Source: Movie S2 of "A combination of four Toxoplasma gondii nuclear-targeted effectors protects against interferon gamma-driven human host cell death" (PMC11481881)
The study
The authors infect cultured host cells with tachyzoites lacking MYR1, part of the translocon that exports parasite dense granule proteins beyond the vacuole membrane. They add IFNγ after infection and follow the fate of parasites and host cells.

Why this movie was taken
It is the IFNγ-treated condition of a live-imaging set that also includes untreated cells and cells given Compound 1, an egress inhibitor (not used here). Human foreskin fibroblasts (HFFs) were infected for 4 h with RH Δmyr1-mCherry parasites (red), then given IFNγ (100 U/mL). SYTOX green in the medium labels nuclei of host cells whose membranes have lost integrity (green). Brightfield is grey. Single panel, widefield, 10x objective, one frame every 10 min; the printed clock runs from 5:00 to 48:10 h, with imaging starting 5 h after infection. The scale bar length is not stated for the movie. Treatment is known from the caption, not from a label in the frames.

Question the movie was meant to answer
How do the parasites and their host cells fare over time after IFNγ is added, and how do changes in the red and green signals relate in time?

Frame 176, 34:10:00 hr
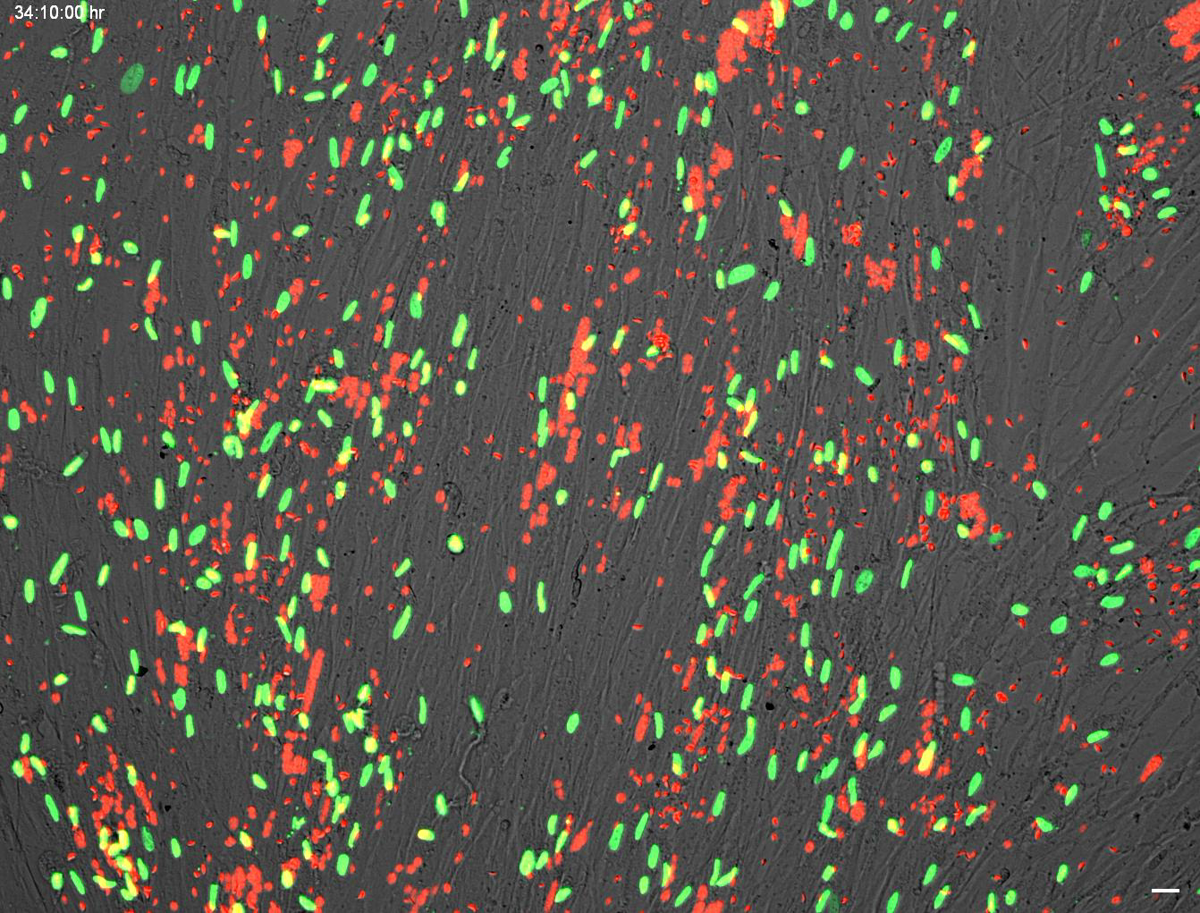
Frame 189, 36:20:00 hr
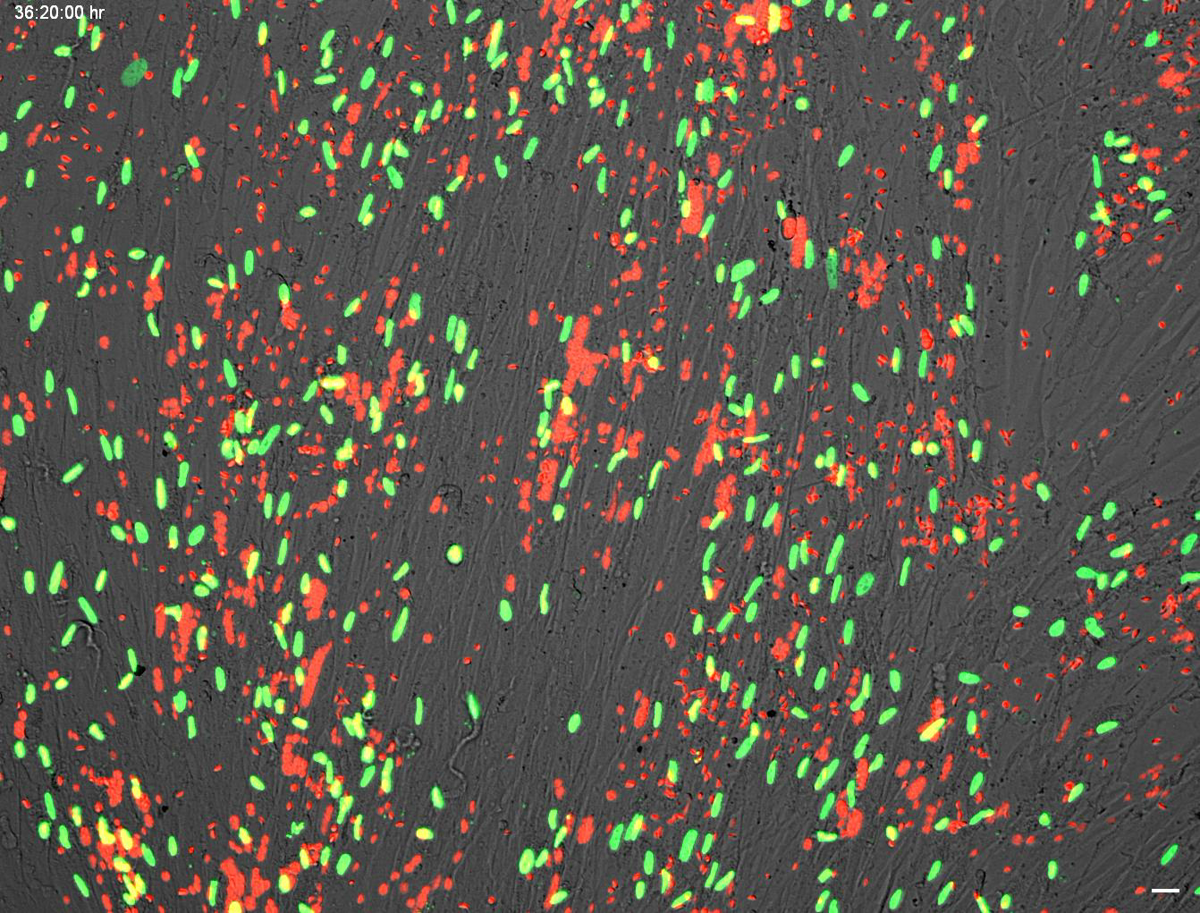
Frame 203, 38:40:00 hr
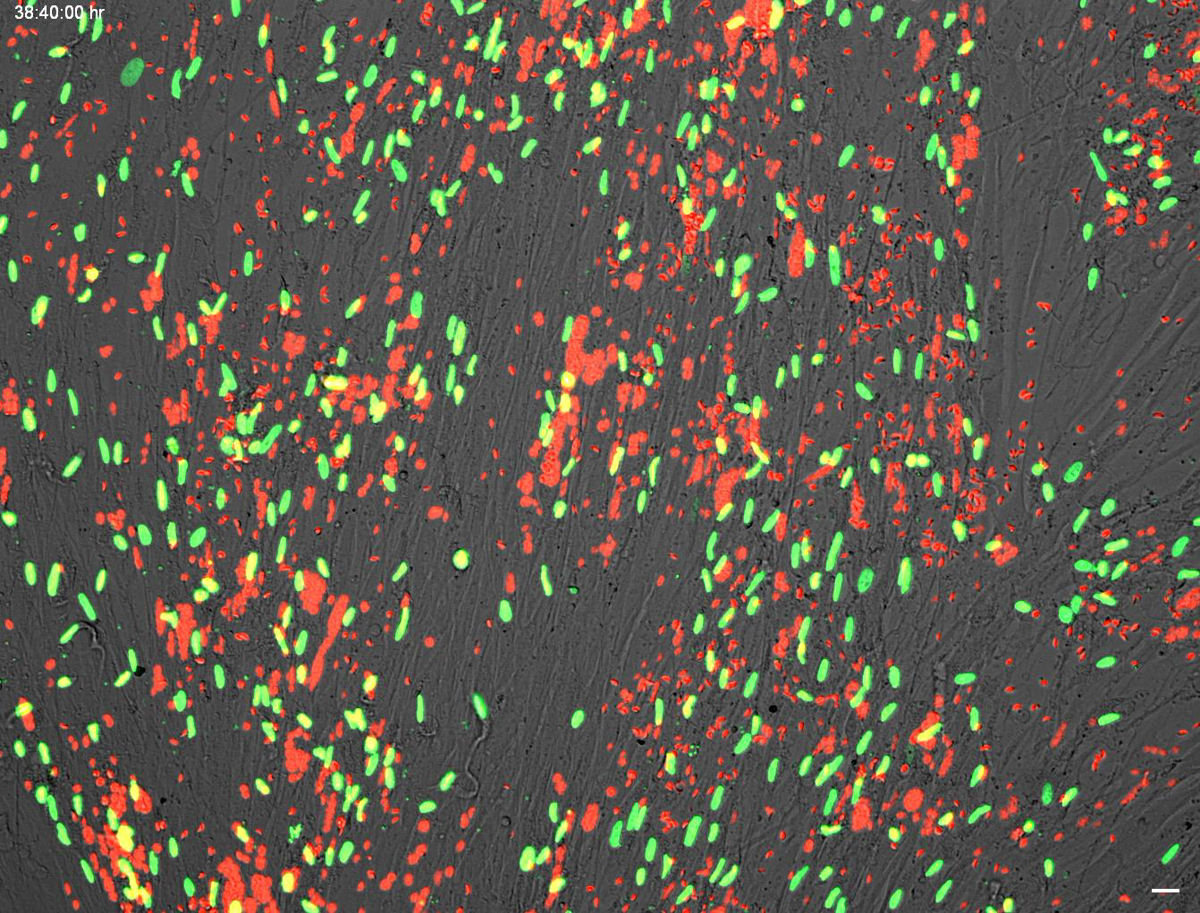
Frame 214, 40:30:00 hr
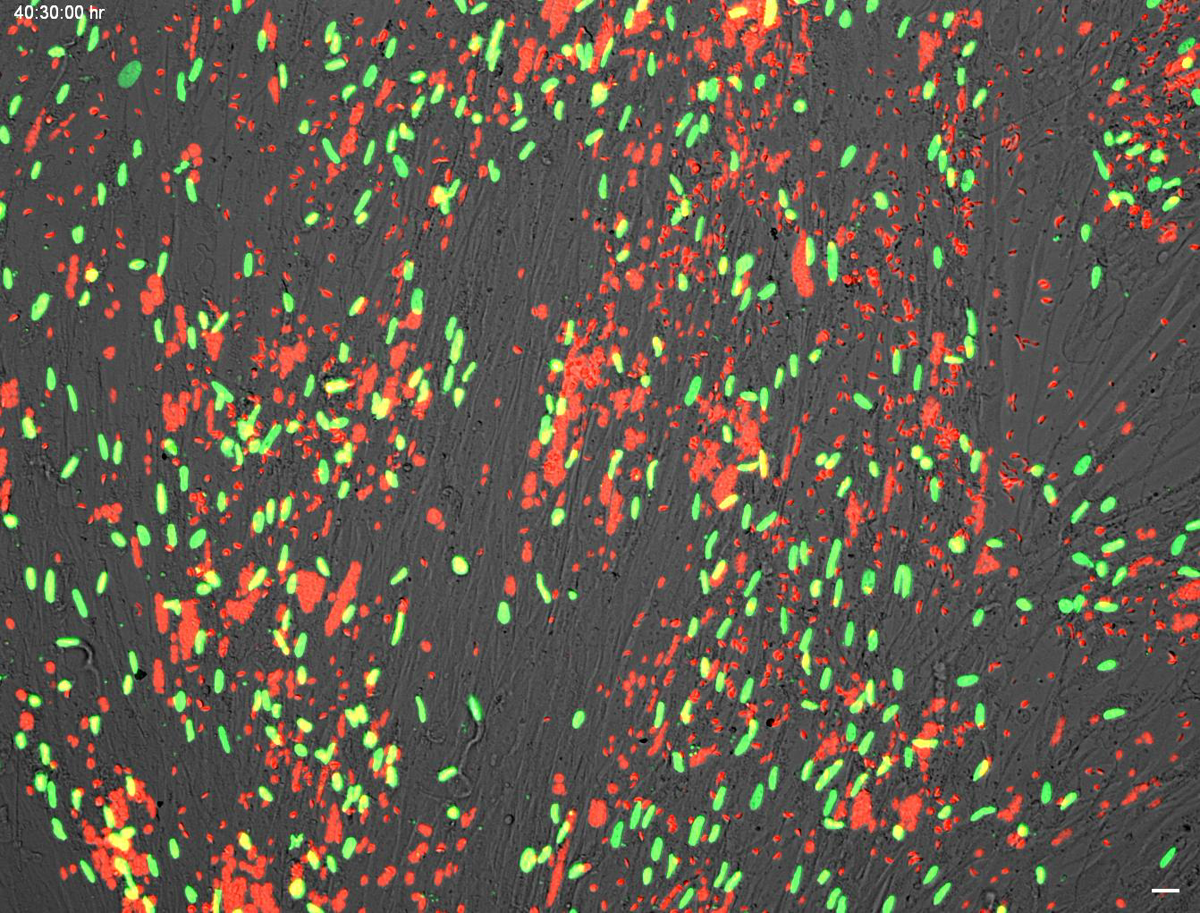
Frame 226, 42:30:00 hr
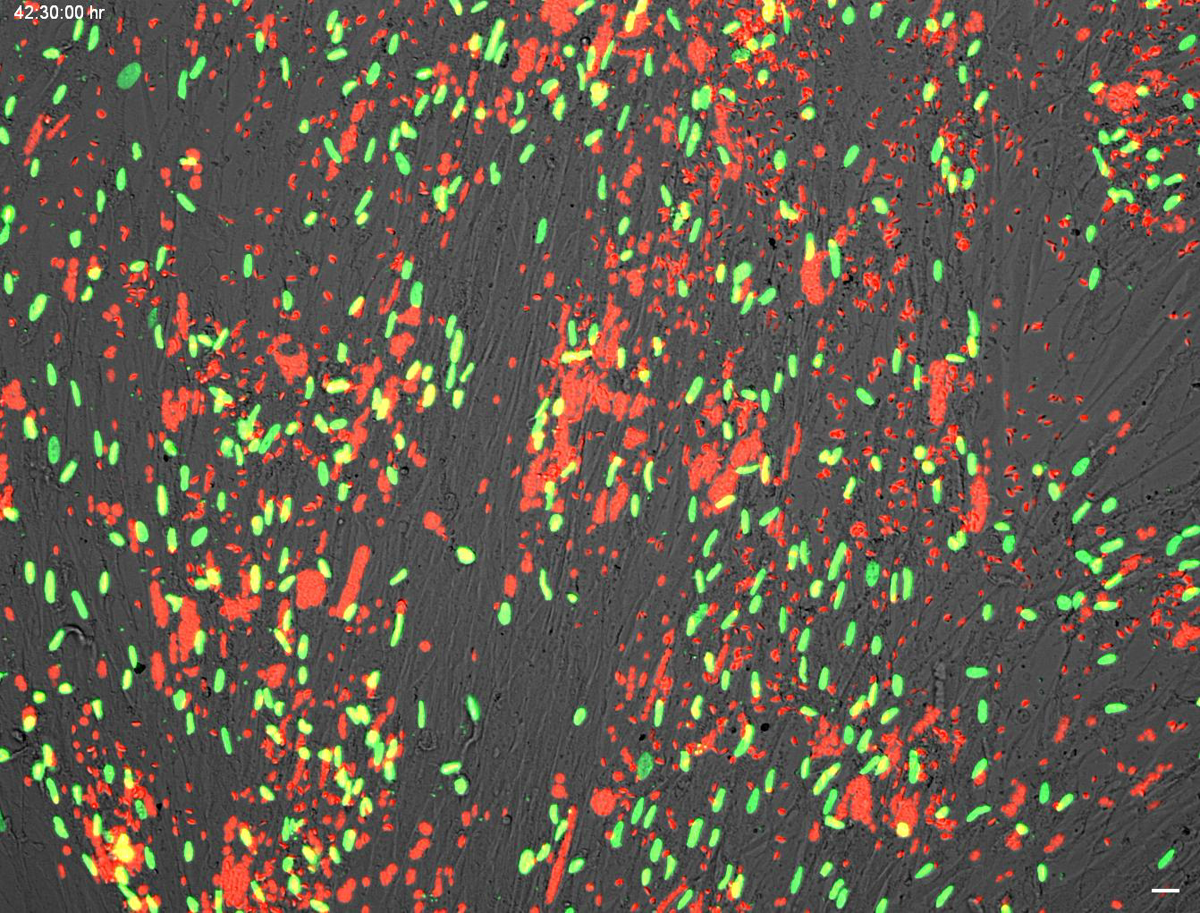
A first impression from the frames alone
Later-round vacuoles reach much larger sizes than those that opened in the first wave, although IFNγ was not removed. Frames: most first-round vacuoles opened by about 24 h while small or modestly lobed; later masses became several times larger and some were still closed at 48:10. Inference: IFNγ activity or host responsiveness may fall with time; survivors may sit in poorly responding fibroblasts; parasites may adapt; or a large mass may be several vacuoles in one host. The tolerance of cells exposed to IFNγ before invasion is notable, because pre-exposure would be expected to restrict more strongly.

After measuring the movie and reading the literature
Most late parasite masses are several vacuoles together
Parasite clumps in interferon-treated cells become much larger late in this one movie, and most that could be traced (5 of 6 by eye) began as several separate bodies lying together, while single late vacuoles grew no faster than first ones; whether interferon's effect fades was not tested directly.

What cannot be decided comes first: nothing in these movies measures interferon signalling, re-doses it or marks host-cell borders, so a fading response cannot be excluded directly, and there is no replicate movie.

The late masses are real. Largest red components rise from 494 px at 23:00 to 6,512 at 47:00, against at most 495 px for tracked first-round vacuoles when lost. Where do they come from? Of six masses followed by eye, five began as several bodies lying together, in three directly after a nearby vacuole opened; one was unresolved. Tracing all large components back 4 h gave two or more ancestors in 10 of 12, 11 of 15, 15 of 23 and 16 of 25 resolvable masses at four time points, but in only 1 of 48 and 2 of 59 large vacuoles of untreated cells. Against this, 8 h back most no longer resolve (5 of 21 multiple at frame 200), and some masses trace to one body.

Single vacuoles did not grow faster later: median 100, 127 and 168 px at 9, 12 and 15 h, versus 99, 132 and 190 in the first round. Closure time is less clear. By 12 h, late vacuoles had been lost more often (closed fraction 0.36 and 0.68) than first-round ones (0.92), which argues against a general loss of interferon's effect. By 18 h the latest group was nominally higher (0.53 versus 0.39), with four at risk and overlapping intervals. Tracking errors and censored merges limit both numbers.

The reader's refutation test required each mass to be a merger held no longer than first-round vacuoles. The merger half mostly holds; the duration half fails for at least one mass, a two-body rod apparently closed about 32 h. One isolated late vacuole also stayed closed 24 h. Yet the first round was uneven too: 40 of 78 closed at 19:00 and 11 at 24:00. I infer crowded reinvasion plus host-to-host differences.

The paper reports early egress and local reinvasion and completion by 19 h, which this field does not match; I found no later-round analysis. Screens disagree on MYR1 in pre-exposed fibroblasts. Larger fused masses form without interferon.

Overall: a sound observation, most simply explained by crowding, with two long-closed cases left open.

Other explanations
1. IFNγ activity or responsiveness fades (about 15%). For: S(18h) 0.53 versus 0.39, overlapping intervals; unfiltered survival at 20-24 h also slightly higher late (0.22-0.35 versus 0.19-0.30); single late vacuoles closed 19-24 h. Against: late losses by 12 h exceed first-round and untreated ones. Not tested directly.
2. Poorly responding host subset (about 40% as a contributor, compatible with the best reading). For: mass (c); first-round vacuoles lasting to 31-33 h on the clock; the paper's 20% of infected cells unchanged under IFNγ + Compound 1. Not tested.
3. Hosts exposed before invasion respond differently (about 15%). For: MYR1 not a hit in prestimulated HFFs. Against: MYR knockouts reduced in IFNγ-activated HFFs.
4. Parasite adaptation (under 3%): single-vacuole growth unchanged.
5. Segmentation overlap alone: explains the very largest areas, not the coherent bodies (c), (d) and (b) seen by eye.

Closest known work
Nearest: PMC11481881 (source, opened): same movie, early egress and local reinvasion described; left as new is only the origin of later masses and the uneven first-round closure. PMC10128063 (opened in passages): MYR1/2/4 not significant hits in prestimulated HFFs; GRA70-complex knockouts leave early; no later-round tracking found. PMC10373997 (opened in passages): MYR knockouts reduced in vacuole number and size in IFNγ-activated HFFs; no lineage tracking found. Searches 25 and 37 gave no direct match in titles and abstracts.

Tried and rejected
First tracker run gave no output, rewritten. Component size as vacuole size: rejected, merging. Survival without a replication filter: rejected because free parasites and crowding create false losses; it also shows losses in untreated S1 (first round 0.90 at 24 h; late cohorts 0.75-0.89), so the tracker has a real error rate. A 14-event montage showed both real openings and tracking errors. 280 of 661 long S2 tracks ended by merging. My earlier statement that all four traced masses were multi-founder was too wide: (d) was then untraced; now traced, and counts are given for six.

